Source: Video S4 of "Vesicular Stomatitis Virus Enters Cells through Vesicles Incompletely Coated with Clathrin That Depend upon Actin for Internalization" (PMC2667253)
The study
The authors image single fluorescent VSV particles (bullet-shaped, about 180 x 70 nm) on live BSC-1 monkey kidney cells by spinning disc confocal microscopy, together with tagged proteins of the endocytic machinery, to study how the virus is taken up.

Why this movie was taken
It belongs to the tests of dynamin, a large GTPase involved in separating coated pits from the plasma membrane. Cells express tomato-clathrin light chain (tom-LCa, red) and the σ2 subunit of the adaptor AP-2 fused to eGFP (green); virus is blue (Alexa Fluor 647 dye). Cells were inoculated with virus, and dynasore, a small-molecule dynamin inhibitor, was added to 80 µM after 5 min. Filming began 12 min after dynasore addition. Single panel, overlay of three channels; drawn blue circles mark two virus particles that are in coated pits at the start. The printed clock runs from 00:00:00 to 00:09:54 (100 frames, about 6 s apart); playback is about 10 times real time. No scale is given. No untreated cell is shown.

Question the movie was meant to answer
What happens over time to the circled virus particles, and to the clathrin and AP-2 signals at them, in the presence of dynasore?

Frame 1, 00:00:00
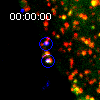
VSV enters cells by clathrin-mediated endocytosis. AP-2 binds the inner face of the plasma membrane and recruits clathrin, and the growing coat helps bend the membrane into a pit around a particle bound outside. In other work, dynamin assembles at the neck and drives scission using GTP. The freed vesicle then loses its clathrin within seconds and carries the virus inward; virus-containing pits usually finish within a few minutes. Here dynasore has been present for 12 minutes, so the test is whether dynamin is needed: a productive pit should lose its clathrin and AP-2 while the virus moves off, whereas a blocked one should keep virus and coat together at one site.

At the start, both circled particles lie at the thin cell margin and coincide with coat proteins. The lower one overlaps strong clathrin and AP-2; the upper one also overlaps both, but with weaker coat signal relative to virus. Elsewhere, spots rich in both proteins are probably surface pits or clusters of them, while clathrin spots with little AP-2 may include endosomal or Golgi-derived coats. Another particle sits beside a clathrin spot near the upper cell edge without clear overlap. One frame cannot distinguish a stalled pit from one still assembling, nor an open neck from a closed one.

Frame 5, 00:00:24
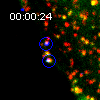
Both virus-containing pits keep their coats through these 24 seconds. Each circled particle stays at the cell margin, still overlapping clathrin and AP-2, and neither moves inward, so there is no sign of uncoating or vesicle departure. This fits a block before scission, but it is too short to show one: an untreated pit still assembling around a virus could look the same.

The rest of the cell gives a useful contrast. Deeper in the cell, several clathrin-rich structures with little AP-2 shift, split or fade from one frame to the next, while several compact AP-2-rich spots hold their positions. The mobile ones are probably coats on endosomes or Golgi-derived carriers, and the stationary ones probably surface pits. Dynasore has therefore not frozen intracellular movement in general, so the stillness of the virus particles more likely reflects attachment at the plasma membrane. The uncircled particle near the upper edge also remains beside its clathrin spot without clearly merging with it.

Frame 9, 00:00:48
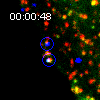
Both virus-containing pits still hold their cargo and coat at the cell margin 48 seconds in. The lower particle keeps strong clathrin and AP-2. The upper one's weaker coat sits toward one side of the virus, and clathrin and AP-2 are displaced the same way, as they were more slightly at the start. That looks more like a coat formed against part of the particle than a coat coming off, although small movements between exposures could add to the shift. Neither virus has left for the cell interior.

More virus is meanwhile reaching the field. One particle appears near the upper edge, comes close to the clathrin there and then lies farther away, which suggests a loosely held or unattached virion. A larger virus signal, perhaps a clump, appears over the cell only in the latest frame, without evident coat, and may be landing or just passing through focus. Deeper in, clathrin-rich structures keep shifting around AP-2-containing spots that stay in place, so intracellular traffic continues while the virus pits stay put.

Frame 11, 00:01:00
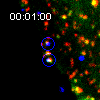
Both marked virus particles are still held in coated pits at the cell margin one minute in, with no uncoating or inward departure. At the upper one, clathrin and AP-2 still overlap the virus from the same side, so the sideways offset is a lasting feature of this pit and not a step in coat loss. A minute is still within the time an untreated pit might take around VSV, so a block remains likely but unproven.

The large virus signal over the cell now looks more like a particle or clump that has landed than one passing through focus. It persists through these 12 seconds, whereas a free virion would probably diffuse out of view between frames. It moves a short way and comes to lie beside a spot containing clathrin and AP-2, without clear overlap. That suggests loose attachment and drift over the surface, not capture by a pit. Another particle appears beyond the cell edge with no coat, presumably in the medium or on the glass.

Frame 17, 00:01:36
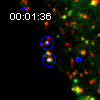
Both marked virus particles remain in coated pits at the cell margin, so neither pit has completed uptake. The lower one keeps strong clathrin and AP-2. The upper one still overlaps clathrin, but its AP-2 looks weaker at the end. Because its overlap has fluctuated throughout and the particle has only edged slightly along the margin, I would not read this as uncoating. At 96 seconds, a stall remains likely but unproven.

The large virus signal stays beside its clathrin/AP-2 spot for most of the interval, then slips a short way off without gaining a coat. This fits loose surface attachment without capture. The particle beyond the cell edge has gone, so it was probably free in the medium. At the upper edge, virus now partly overlaps clathrin, but particles there come and go, so this may be transient. Deeper in, a clathrin-rich cluster disperses, leaving smaller AP-2-containing spots in place, so clathrin is still redistributing inside the cell.

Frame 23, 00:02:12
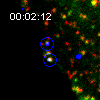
Both pits still hold virus and coat together at the cell margin, now more than two minutes into filming and about 14 minutes after dynasore was added. The lower pit keeps strong clathrin and AP-2. At the upper one, AP-2 is detectable again, so its earlier dimming was fluctuation, not coat disassembly. Its coat lies toward one side of the virus through most of this interval, while the lower coat is offset in a different direction. A uniform misalignment between channels would not explain both, so each coat may sit against only part of its particle, though small movements between exposures remain possible. The persistence increasingly favours a stall, without revealing whether the necks are open.

The large virus signal over the cell wobbles back toward a clathrin/AP-2 spot without merging, as a loosely tethered clump might. Virus appears briefly beside the upper pit and is gone six seconds later, probably free in the medium. At the upper edge, the overlap with clathrin is lost, so that contact was transient.

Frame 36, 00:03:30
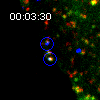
Both virus-containing pits remain stalled at the cell margin after three and a half minutes, plus whatever time they had existed before filming. The lower particle keeps strong clathrin and AP-2. The upper one's weaker coat dims partway through, then is visible again on the same side of the virus, so it has not disassembled. Clathrin signal across the whole cell has by now fallen to about half, so gradual dimming of the coats is mostly bleaching. This dwell now exceeds the roughly two minutes reported for VSV pits in untreated BSC-1 cells (PMC2947997), making slow normal assembly less likely and a block before scission more so, though without an untreated cell in this field.

Elsewhere, a compact clathrin spot with little AP-2 holds its place for about 50 seconds and then disappears from its site, so some clathrin structures still turn over or move away. The large virus signal swings from one side of its neighbouring clathrin/AP-2 spot to another without merging, probably tethered nearby but not captured. At the upper edge, virus overlaps clathrin for at least 12 seconds and then separates again: another contact without stable capture.

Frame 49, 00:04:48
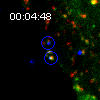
The two virus-containing pits are still not resolved at 4 min 48 s, nearly 17 minutes after dynasore was added. The lower virion keeps clathrin and AP-2, both weighted toward its cell-body side. The upper one's coat is the weaker link: it stays on the same side of the virus, but by the end only a little clathrin is clear and AP-2 is hard to see. Bleaching is carrying this dim coat toward the limit of detection, and the virus has not moved inward, so I would not call this release.

Coats without virus are held too. A clathrin/AP-2 spot at the margin, between the two circled particles, has been there since the start, and several others on the cell keep their places throughout these 78 seconds. Ordinary pits in untreated BSC-1 cells usually finish within 30 to 60 seconds (PMC2947997), so this fits a general block of scission, although long-lived clathrin plaques could look the same.

The large virus signal moves away from its neighbouring coated spot, then drifts back beside it within about 50 seconds, as if tethered but uncaptured. A diffuse virus signal beyond the cell edge is probably passing in the medium.

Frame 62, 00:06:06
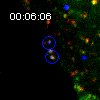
Both virus-containing pits remain stalled past six minutes of filming, about 18 minutes after dynasore was added. The upper pit regains clear clathrin and AP-2 within 12 seconds, on the same side of the virus, and still has both at the end. Its weak coat at 4:48 was therefore fluctuation, not uncoating. The lower pit also keeps both proteins. The two particles shift only slightly, together with the nearby cell margin, rather than departing inward. Such a long dwell makes slow normal assembly harder to sustain and favours arrest before scission, though clathrin and AP-2 cannot show whether the necks are open.

New virus evidently still binds the cell. A large particle or clump appears by 5:00 near the upper part of the cell and holds its place for over a minute near coated spots, without acquiring a coat. The earlier large virus signal leaves its neighbouring clathrin/AP-2 spot and stays off it, while that spot remains, so their contact was probably incidental.

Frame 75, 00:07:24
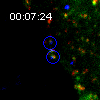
The two virus-containing pits are still arrested at 7 min 24 s, more than 19 minutes after dynasore was added. The lower virion keeps clathrin and AP-2 on its cell-body side throughout. The upper one's coat weakens around 6:48 but remains detectable on its usual side. By the end its virus signal is dimmer too, and clathrin, AP-2 and virus are fading gradually across the field, so bleaching explains the loss better than selective uncoating. Both particles edge toward the cell body with the nearby margin and its virus-free coat.

The uncaptured virus signal over the cell behaves differently: it drifts toward the cell margin for about 40 seconds and by 7:12 reaches another clathrin/AP-2 spot, touching its clathrin-rich end, then lies beside it. Outward travel argues against transport of a newly internalised virus and probably reflects drift of a loosely bound particle over the surface until something holds it again. The large signal higher on the cell stays put. Inland, one bright clathrin/AP-2 spot loses much of its clathrin early in this interval but stays in place, so a mobile clathrin structure may simply have moved off it.

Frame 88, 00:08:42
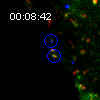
Both virus-containing pits remain arrested at 8 min 42 s, nearly 21 minutes after dynasore was added. The lower pit keeps clathrin and AP-2 on its cell-body side. Its virus signal, which has been falling steadily rather than dropping suddenly, becomes hard to see around 8:06 to 8:12, brightens beside the coat at 8:30 and is still there, weakly, at the end, so the virion has not left. The upper virion also stays in place, its faint coat flickering on the usual side. Its virus signal is fading as well, as are the uncaptured particles, so bleaching is enough to account for the dimming. Neither pit shows the expected sequence of coat loss followed by inward movement, which continues to favour a block before scission.

The uncaptured virus signal has stopped its outward drift and wavers beside the same clathrin/AP-2 spot, probably held by the surface but without a stable coat of its own. Inland, the outlines of coated spots vary from frame to frame with no lasting change in arrangement, and most neighbouring spots persist, although all are dimmer.

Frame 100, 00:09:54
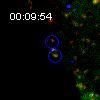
Both coated pits remain unresolved to the end of filming, almost 22 minutes after dynasore was added. The upper virion still sits against its coat, where clathrin is clear but AP-2 faint in the last frame. The lower pit keeps clathrin and AP-2, dimmed gradually along with the rest of the cell. Its virus signal flickers at the limit of detection, is last distinct at 9:42 and is missing from the final two frames. This ends a smooth decline that began early in the movie, so bleaching is the likeliest reason, though late escape from an open pit cannot be excluded. Uptake would look different: in untreated cells filmed for the same study, clathrin and AP-2 vanish from a virion within about 10 seconds while the virus stays bright.

Inland, the remaining clathrin/AP-2 spots are weak and ragged, which fading alone could produce. The loosely held virus wavers beside its coated spot, uncaptured, and the large one higher up stays put.

Together, the persistent pits, with and without virus, support a requirement for dynamin before vesicle release and uncoating. Without a marker of the pit neck, the movie alone cannot prove that dynasore blocked scission or acted only through dynamin.

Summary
VSV enters cells through clathrin-coated pits: AP-2 links clathrin to the plasma membrane, the coat helps enclose the virus, and in other work dynamin drives scission before the vesicle uncoats and moves inward. With dynasore present for 12 minutes before filming, both circled virions began in pits containing clathrin and AP-2 at the cell margin. Neither pit showed coat loss followed by inward departure during the next 9 min 54 s. The upper pit's weaker coat fluctuated, notably around 4:48–5:00, but stayed on one side of the virus from the first frame to the last. The lower pit kept clathrin and AP-2 to the end, while its virus signal fell steadily, flickered at the limit of detection after about 8:06 and was last distinct at 9:42. Clathrin, AP-2 and virus all faded gradually across the field, so this dimming is mostly bleaching. A virus-free clathrin/AP-2 spot between the two virions also lasted the whole movie. Elsewhere some clathrin-rich structures moved or disappeared, so the cell's traffic had not stopped. A large virus signal that arrived at about 0:48 drifted between coated spots and gained no stable coat.

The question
The circled virions stayed with their coats instead of completing uptake, as expected if dynamin is needed before vesicle release and uncoating. Frames 00:00:00, 00:01:00, 00:03:30 and 00:06:06 show virus, clathrin and AP-2 together at both sites. At 00:09:54 the upper virus remains against clathrin with faint AP-2; the lower coat remains, but its virus has faded out. Untreated cells filmed for the same study (Video S2) show what is missing: each of three circled virions carries a strong coat for about a minute, then loses clathrin and AP-2 within about 10 seconds while the virus stays bright. Published VSV pits last about two minutes in BSC-1 cells (PMC2947997), so these pits outlived normal ones several-fold. The movie answers what happened clearly for the upper particle and for the lower until about 8 minutes, less so afterward. It answers the cause only partly: there are two particles, no marker of neck closure, and dynasore has targets besides dynamin (PMC4396812).

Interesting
1. Each coat lies toward one side of its virus, in different directions in the two pits, and clathrin and AP-2 agree each time, which rules out a uniform channel shift. Electron microscopy of untreated cells shows a partial clathrin coat at one end of the long VSV particle (PMC2947997), so the same may be visible here. Confidence is moderate, because the offsets are near the resolution limit; correlative electron microscopy of the same pits would test it.

2. The arrest alone does not single out dynamin. VSV uptake also needs actin assembly (PMC2947997), dynasore can destabilise actin filaments (PMC4396812), and in the same study's cytochalasin D movie (Video S9) a virion likewise stays in a clathrin-coated pit. The virus-free coats that persist here help, because ordinary pits without virus do not need actin for uptake in these cells (PMC2947997). Long-lived clathrin plaques, which do need actin, remain an alternative. A dynamin knockdown, or dynasore beside an actin marker, would separate the two.

3. The circled pits, the virus-free coat between them and the cell edge move toward the cell body, the pits about four times as far as inland coated spots (compare 00:00:00 with 00:09:54). The margin is probably retracting slowly and carrying its attached pits. I am fairly confident of the relative movement, not its cause; an actin or membrane marker, with and without dynasore, would help.

4. The large virus signal stays on the cell for about nine minutes, near one coated spot and later another, without clear capture. It may be a clump too large for a pit, it may lack firm receptor binding, or stalled pits may have depleted free coat proteins. Confidence is low; sizing particles and comparing capture rates before and after dynasore washout would separate these.

